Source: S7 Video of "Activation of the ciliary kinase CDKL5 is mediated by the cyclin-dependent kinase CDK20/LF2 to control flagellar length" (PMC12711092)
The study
The authors use the green alga Chlamydomonas reinhardtii, which swims with two flagella, and mouse cells to ask how the protein kinase CDKL5 is regulated and what it does in cilia and flagella. In people, variants in CDKL5 cause a severe neurodevelopmental disorder.

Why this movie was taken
It is one of a set of high-speed clips made to compare flagellar waveforms in wild-type cells, lf5 mutant cells and lf5 cells carrying a CDKL5-GFP transgene. This clip shows an lf5 cell, the mutant without CDKL5 (allele lf5-2, a deletion that removes the kinase domain and is thought to be null). A live cell swims freely and is filmed in a single grey-scale view; there is no fluorescent marker. The methods say waveform movies were taken by DIC microscopy at 1,000 frames per second; that all recorded frames are kept in this file is not stated. No clock or scale bar is printed, and no pixel size is given for this clip. The paper does not identify the dark round spots or blurred objects in the background.

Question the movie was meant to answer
How do the two flagella of a swimming cell without CDKL5 move during the beat cycle, in shape and in timing relative to each other?

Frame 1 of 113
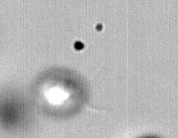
This Chlamydomonas cell is a single alga that normally pulls itself through water with two flagella rooted at its anterior pole. In each flagellum, dynein motors slide the doublet microtubules of a 9+2 axoneme past one another, and structures that resist and regulate sliding turn it into travelling bends. In wild-type cells, the pair usually performs a breaststroke, with a sweeping effective stroke and a strongly bent recovery stroke, about 50-60 times a second. At 1,000 frames per second, one such beat would span roughly 17-20 frames, if every recorded frame was kept.

This cell lacks CDKL5, a kinase known from other work to restrain flagellar length; lf5 mutants grow overlong flagella. The clip asks whether they still bend normally and stay coordinated.

At this moment, one flagellum can be followed, leaving the edge of the rounded cell body as a gently curved thread with no sharp bend, which places the anterior pole probably near that side. It fades before a definite tip, so its length cannot be judged. The second flagellum is not resolved, perhaps because it lies out of focus or against the body; its absence cannot be inferred. One frame cannot reveal stroke phase, coordination or swimming.

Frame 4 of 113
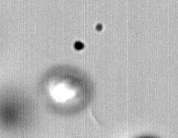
The cell is in what looks like an effective stroke: the visible flagellum swings rearward as a nearly straight, gently bowed oar while the body advances the opposite way. Over three steps it turns by roughly 40 degrees, the part near the body leading and the outer part trailing. That lag fits dynein-driven bending near the base working against viscous drag on the outer shaft. The body moves about a tenth of its diameter, a little at each step. At this scale viscosity cancels inertia almost at once, so this displacement is thrust being made now, not coasting.

If every recorded frame was kept, the sweep took about 3 ms, a plausible pace for part of a wild-type effective stroke. Losing CDKL5 therefore has not abolished a forceful power stroke here. The leading side is probably anterior. The partner remains unresolved, so synchrony is untested, and the faint outer end still leaves length unknown.

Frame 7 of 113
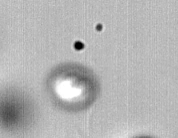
The effective stroke is continuing into its later part. The visible flagellum swings another 40 degrees or so rearward, from pointing obliquely ahead of the trailing side to lying slightly behind perpendicular to the direction of travel, and it remains nearly straight. No tight bend has formed near its base, so dyneins have probably not yet switched to the opposing side of the axoneme to start recovery. The shaft becomes very faint, partly because DIC contrast depends on its orientation, so its outer shape and length are uncertain.

The body advances about 12% of its apparent diameter, slightly more than in the previous interval. For a cell about 10 µm wide filmed at 1 ms per frame, that is roughly 400 µm/s, and probably an underestimate because the out-of-focus rim makes the body look wider than it is. This is fast but plausible for a mid-stroke surge. The body turns little in the image plane. One oar pulling alone should yaw the cell, so the unseen partner is probably pulling too, but this is indirect evidence and cannot establish synchrony.

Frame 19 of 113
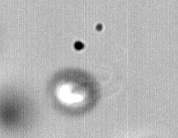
The cell finishes its effective stroke and enters recovery. The visible flagellum reaches its most rearward position around frames 9-12, pointing back beneath the flank. By frames 14-15 a curved segment has appeared ahead of the leading side while the outer shaft still trails behind, and by frames 17-19 the curve reaches farther forward as a broad hook. This fits a switch in the active dynein set that sends a bend from base toward tip, letting the shaft return folded close to the body, with less drag.

The body confirms the switch: it advances until about frame 12, then by frame 19 slips about 12% of its apparent diameter. Measured against the midline between the two curved segments now ahead of the body, about 11% of that is backward and only about 6% sideways. Backward slip during recovery is normal in wild-type cells.

The second segment, a small loop on the other side of that midline, appears by frames 16-17, two or three frames after the first. The two are probably both flagella recovering nearly together, which supports this as the anterior end, though two parts of one long flagellum remain possible. Without CDKL5, the stroke switch still works here. Recovery is unfinished, so beat period and precise synchrony remain open.

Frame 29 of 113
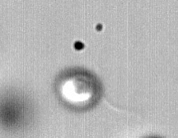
The cell completes recovery and starts a second effective stroke. Around frames 21-22, two curved segments lie ahead of the body on opposite sides of its axis, each still bent, which strengthens the reading of two flagella recovering at roughly the same time. By frames 26-27, one flagellum reaches forward with a nearly straight base and a hook near its outer end: the recovery bend has travelled outward while the base has already begun the next stroke. That flagellum then swings rearward.

The body slips slightly back until about frame 24, then advances some 15% of its diameter by frame 29, veering away from the visible oar. The partner fades from view, so matched effective strokes remain unproven.

From an effective stroke already under way in frame 1, this cycle spans roughly 25-27 frames. If every frame was kept, that means about 37-40 beats per second. That is below the usual wild-type figure, but the wild-type and rescued clips of the same set also take about 21 and 23 frames per beat, so this cell is only modestly slower than its own controls. Drag on long flagella is not an obvious cause: in reactivated axonemes, beat frequency does not depend on length (PMC12709253). One cycle cannot show that losing CDKL5 slows beating.

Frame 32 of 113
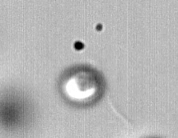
The cell is carrying its second effective stroke into the later part. The visible flagellum sweeps roughly another 20 degrees rearward, about half the turn seen over three steps in the first stroke. It stays gently bowed, with the part near the body leading and the outer shaft trailing, so basal bending probably still works against drag. Its inner part now runs beside the flank, which fits a root farther forward rather than where the thread first becomes visible.

The body advances about a tenth of its diameter, still with a sideways component. Its internal landmarks turn by 5-10 degrees opposite to the oar's sweep, the yaw expected if this oar's torque exceeds its partner's, although rolling could also shift them. A faint, short, curved segment lies against the leading edge on the side away from the oar. It is probably the partner already folding into recovery while the oar still pulls, which would explain the unbalanced torque and would mean that the two are no longer quite in step. It is too faint to be sure. Without CDKL5, this cell repeats the oar-like stroke, and the oar itself has not visibly restarted recovery.

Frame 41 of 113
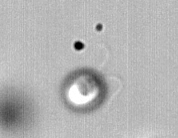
The cell finishes its second effective stroke, and its flagella enter recovery one after the other. The partner goes first: a small loop ahead of the body is present by frames 33-34, is distinct by frame 36 and closes into a ring by frames 38-39, then opens into an arc by frame 41. Meanwhile the oar keeps swinging rearward until it lies along the flank around frames 37-38, slower than in the first stroke. Its inner shaft bends outward only at frames 38-39, and by frame 41 this has become a strong bend with the outer shaft trailing behind, as expected when a new bend grows near the base and travels tipward. The partner thus leads by about five frames, a fifth of a beat, whereas in the previous recovery it started two or three frames after the oar.

The loop's separate inner end and roughly mirrored curvature make a partner flagellum much likelier than one folded thread. The anterior pole therefore probably lies between the two, oblique to the leading side named earlier.

Advance stalls by frames 33-35. The body then shifts about 8% of its diameter, more toward the oar's side than backward, as unequal timing predicts. The oar's recovery onsets are about 25 frames apart, a beat near 40 per second if every frame was kept.

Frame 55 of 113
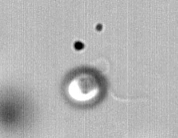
The two flagella drift further out of step. The partner finishes recovery first: by frames 43-46 it unbends and reaches forward while the oar is still folded in a tight hairpin. The oar's recovery bend then travels outward as a hook, and by frames 50-55 its basal part drives rearward in a new effective stroke, the outer shaft lagging. The partner's forward reach thus precedes the oar's by six or seven frames. By frame 53 a small loop reappears ahead of the body, probably the partner already recovering again.

The body slips back about 6% of its diameter until frame 46, then advances some 12%. That advance begins before the oar's power stroke, so the partner probably supplied it. The body also yaws 10-20 degrees toward the oar's side by about frame 50, then partly reverses as the oar pulls, as uneven timing predicts.

This extends the partner's lead seen at the last recovery onset. Wild-type cells also slip phase: one flagellum, the trans in held cells, beats about 30% faster for a few cycles before the breaststroke resumes (PMC3973360). Asynchrony here therefore cannot be attributed to CDKL5 loss. The axoneme still propagates complete bends.

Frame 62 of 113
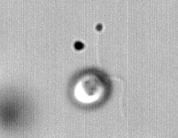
The flagella are now beating close to antiphase. While the oar drives rearward through frames 55-59, the partner is still recovering: its loop ahead of the body opens, and by frames 61-62 it reaches forward nearly straight, ready for an effective stroke. The oar then switches. A bend appears near its base by frames 60-61 and is strong by frame 62, with the outer shaft still trailing. Uneven forces fit the motion: the body moves about 11% of its diameter, veering toward the oar's side so that only part of the step is headway along the midline, and it turns about 5 degrees opposite to the oar's sweep before that turn stops.

The oar's recovery onset comes about 22 frames after the last, versus about 25 before, so its period varies. The partner repeats its loop and forward reach about 16-18 frames apart. It is probably beating faster, as the trans flagellum does during wild-type phase slips, though its identity here is unknown. The slip has thus lasted, but both axonemes still form and propagate bends without CDKL5.

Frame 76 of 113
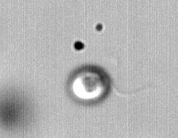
The flagella remain close to antiphase, so the cell rocks rather than advances. Through frames 62-69, the partner makes an effective stroke, sweeping from its forward reach until it lies along its own flank, while the oar folds into a hairpin whose bend travels outward to a distal hook. Roles then swap. By frame 71 a loop forms at the partner's base and enlarges as recovery starts; the oar's base unfolds by frame 73 and, by frame 76, drives rearward with its outer shaft trailing.

The body answers each oar in turn. It shifts about 6% of its diameter toward the oar's side and yaws opposite to the partner's sweep, then moves about 11% away from the oar, almost entirely sideways to the midline, as that yaw reverses. The changing internal texture suggests some tilt or roll too.

The partner's recovery loops emerge near frames 53 and 71, 18 apart, while the oar's latest effective strokes start near 51 and 73, about 22 apart. The partner is therefore beating roughly a fifth faster. Without CDKL5, both flagella sustain complete, alternating beats; what broke their synchrony remains unknown.

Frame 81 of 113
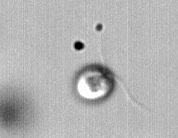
The two flagella are no longer in clear antiphase; their effective strokes are starting to overlap. The oar continues its power stroke, with its inner shaft swinging rearward while the outer part trails and then straightens, so it ends as a gently bowed lever. Meanwhile the partner unfolds from recovery: by frames 79-81 it reaches forward almost straight from the other side of the anterior edge. When it last reached forward, at frames 61-62, the oar had already begun recovering; now the oar is still driving. Thus the partner's lag has probably shortened, although it still trails.

The body advances roughly 10% of its diameter, mostly after frame 79, while drifting toward the oar's side. Two separate threads flanking the anterior edge now make two beating flagella very likely.

The partner's forward reaches at about 61-62 and 80-81 give a period near 19 frames, still shorter than the oar's recent 22. The frequency difference therefore persists, and it is what carries the partner forward in phase. Whether synchrony returns remains open.

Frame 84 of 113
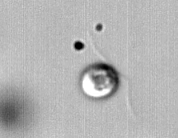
The flagella overlap in their effective strokes only briefly before their phases part. The partner begins its stroke: its inner shaft swings rearward by roughly 30 degrees while the outer shaft lags and curves forward, as viscous drag predicts. The oar sweeps on through frame 83, then by frame 84 its base points outward and a bend leads to a trailing outer shaft, the same shape that marked recovery onset before. Its active dyneins have probably just switched sides.

The body advances roughly 10-13% of its diameter, with a component toward the oar's side, but each step is smaller than the last, as expected when one oar's thrust ends. It turns little.

The partner's forward reach now precedes the oar's recovery onset by about three frames; a cycle earlier the two came almost together. So the partner has gained on the oar. The oar's onsets, near 61 and 84, are about 23 frames apart against the partner's 19, which is enough to account for that gain.

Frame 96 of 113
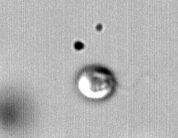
The two flagella now recover with substantial overlap, so the phase slip is probably closing. The oar's basal bend travels outward as a hairpin by frame 88 and a near-closed loop by frames 90-92. By frame 96 its inner shaft slants rearward while the outer part still curves forward, marking a new effective stroke. Meanwhile the partner completes its own stroke along its flank by frame 88, then forms a loop near its base at frames 90-94 that opens into an arc by frames 95-96.

The body advances a little more until frame 86. With both flagella in recovery and little thrust available, it then slips about 11% of its diameter, backward and toward the partner's side.

The partner's recovery now starts about six frames after the oar's, down from about ten a cycle earlier. Since the nearly joint recovery near frames 14-17, the partner has begun recovery again near 33, 53, 71 and 90, four beats, while the oar has done so near 39, 61 and 84, three beats. That resembles wild-type slips, in which the faster flagellum inserts an extra beat (PMC7616080). Synchrony is approaching, not yet restored.

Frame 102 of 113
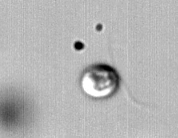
The two flagella are now pulling at the same time, the closest the cell has come to a breaststroke since the slip began. The oar's inner shaft swings rearward by roughly 30 degrees. Its deep curve opens and moves outward, leaving the outer shaft trailing, as expected when dynein-driven bending works against drag. Across the anterior pole, a faint thread, almost certainly the partner, unfolds through frames 97-100 and by frames 101-102 reaches out nearly straight. This is the same forward reach it made near 61 and 80, so it is only starting its effective stroke and still trails the oar, by perhaps four frames against six a cycle ago.

The body barely moves until frame 99, then advances about 10% of its diameter, speeding up with each step while yawing only about 5 degrees. The oar probably supplies the first of this thrust and the partner joins in.

This supports the extra-beat interpretation: the faster partner has nearly made up the phase difference. Stable locking is unproven until both enter recovery together, but losing CDKL5 has not prevented this cell from bringing its strokes back into overlap.

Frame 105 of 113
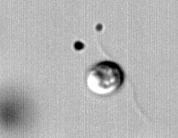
The two flagella are now performing a breaststroke: both sweep rearward together, each turning about 30 degrees over three frames. By frame 105 they extend almost as mirror images, each within about 15 degrees of perpendicular to the direction of travel. On both, the part near the body leads and the outer shaft trails in a shallow bow, and the oar's deeper curve has largely straightened. The oar lies slightly farther back, so the partner still trails by a small margin.

The matched strokes pay off in thrust: the body advances about 14% of its diameter, a large gain for such an interval, at a fairly steady pace and directed roughly between the two oars. It shows no strong yaw, though its changing internal texture suggests a slight roll.

This strengthens the case that the slip is ending. In wild-type cells, contractile fibres linking the basal bodies are thought to help couple the pair, but the movie cannot show whether such coupling locks the strokes here or whether the partner's faster beat has simply brought them back into line. Whether both flagella switch to recovery together is still untested.

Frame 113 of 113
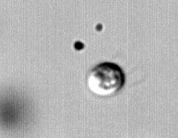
The two flagella now end their effective strokes and switch to recovery almost together, the test that was still missing. Both sweep rearward through frame 106. The oar bends near its base by frames 108-109 and folds into a hairpin; the partner, lying along its flank at frame 108, curves over the anterior edge by about frame 110. By frames 112-113 the hairpin's two limbs point forward, held close together, a low-drag return shape; the partner is too faint to trace fully.

The body confirms the near-joint switch. It advances about 6% of its diameter until frame 108, then slips back by about as much, with only a slight yaw, as nearly balanced recoveries should produce.

Recovery onsets differed by about ten frames, then six, and now by about two, much as in the first recovery near frames 14-17. Between these two near-joint recoveries the partner has made five beats and the oar four, so the slip has probably closed after one extra beat. The clip ends before a second matched beat could show stable locking, and the partner may simply be passing through alignment. In this cell, losing CDKL5 spares both stroke phases; flagellar length and typical beat frequency remain unresolved.

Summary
This Chlamydomonas cell swims with two flagella whose dyneins drive oar-like effective strokes, then switch so that a basal bend travels tipward and each shaft returns folded. The body advances during strokes and slips back in recovery, as expected where viscosity dominates. Times in milliseconds equal frame numbers only if every recorded frame was kept.

The flagella enter recovery within two or three frames of each other near 14-17. By the next recovery the partner leads by about five frames (33-34 against 38-39). The gap widens through 43-55 to near antiphase at 55-76, while the body rocks, shifts sideways and yaws by 10-20 degrees. The partner keeps beating faster and gains one beat: five cycles against the oar's four between the near-joint recoveries at 14-17 and 108-110. Strokes overlap again from about 81, a nearly matched breaststroke follows at 102-106, and recovery starts about two frames apart. Overall the cell moves about one body diameter. The faster beat alone could have carried the partner back, so surviving basal-body coupling is possible but not shown.

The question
The movie answers partly. Without CDKL5, this cell's flagella make recognisable strokes: nearly straight or gently bowed oars in the effective stroke (4-7, 29-32, 105) and travelling hooks or hairpins in recovery (39-55, 86-92, 108-113). Timing is not fixed: near-antiphase at 55-76, nearly matched at 14-22 and 102-110. The oar averages about 24 frames per beat and the partner about 19, roughly 42 and 53 per second if all frames were kept. For comparison, the wild-type clip of this set takes about 21 frames per beat and the rescued clip about 23, with both flagella in step as far as they can be seen.

The partner is poorly resolved early, tips fade, and only one matched beat ends the clip. One cell cannot show subtle waveform defects or whether CDKL5 loss alters synchrony.

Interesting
1. The flagella slip by one extra partner beat, then realign. The partner's roughly 25-30% faster beat is close to the 30% or more reported for the faster, usually trans, flagellum in wild-type slips (PMC3973360, PMC7616080). Two of the other three lf5 clips (S5, S6) also show flagella out of step and one (S8) is nearly in step, against none in the single wild-type and rescued clips. I am confident of the slip, but not of flagellar identity or any CDKL5 link, because so few selected cells are shown. Test: locate the eyespot, and compare slip rates in long recordings of wild-type, lf5 and rescued cells.

2. The oar looks overlong. Its visible part reaches about 1.3 sharp body diameters (105), about 1.4 times the visible length of flagella in the wild-type and rescued clips if magnification is the same. It beats only slightly slower than in those clips, and frequency did not depend on length in reactivated axonemes (PMC12709253), so extra length need not slow it. Confidence is moderate for length, low for any effect on frequency. Test: measure length and frequency in the same cells, including lf5 flagella regrowing through normal length.

3. The body outline sharpens and internal texture changes between frames 1 and 113, so the cell probably changes depth and rolls or tilts. The defocused outline is some 40% wider early on, so distances given in body diameters are not equal across the clip. The oar's first stroke also ends roughly 35 degrees farther back than its later ones, which could be a real change in amplitude or the effect of roll. I am moderately sure of the depth change, less of rotation. Test: three-dimensional tracking with eyespot orientation.

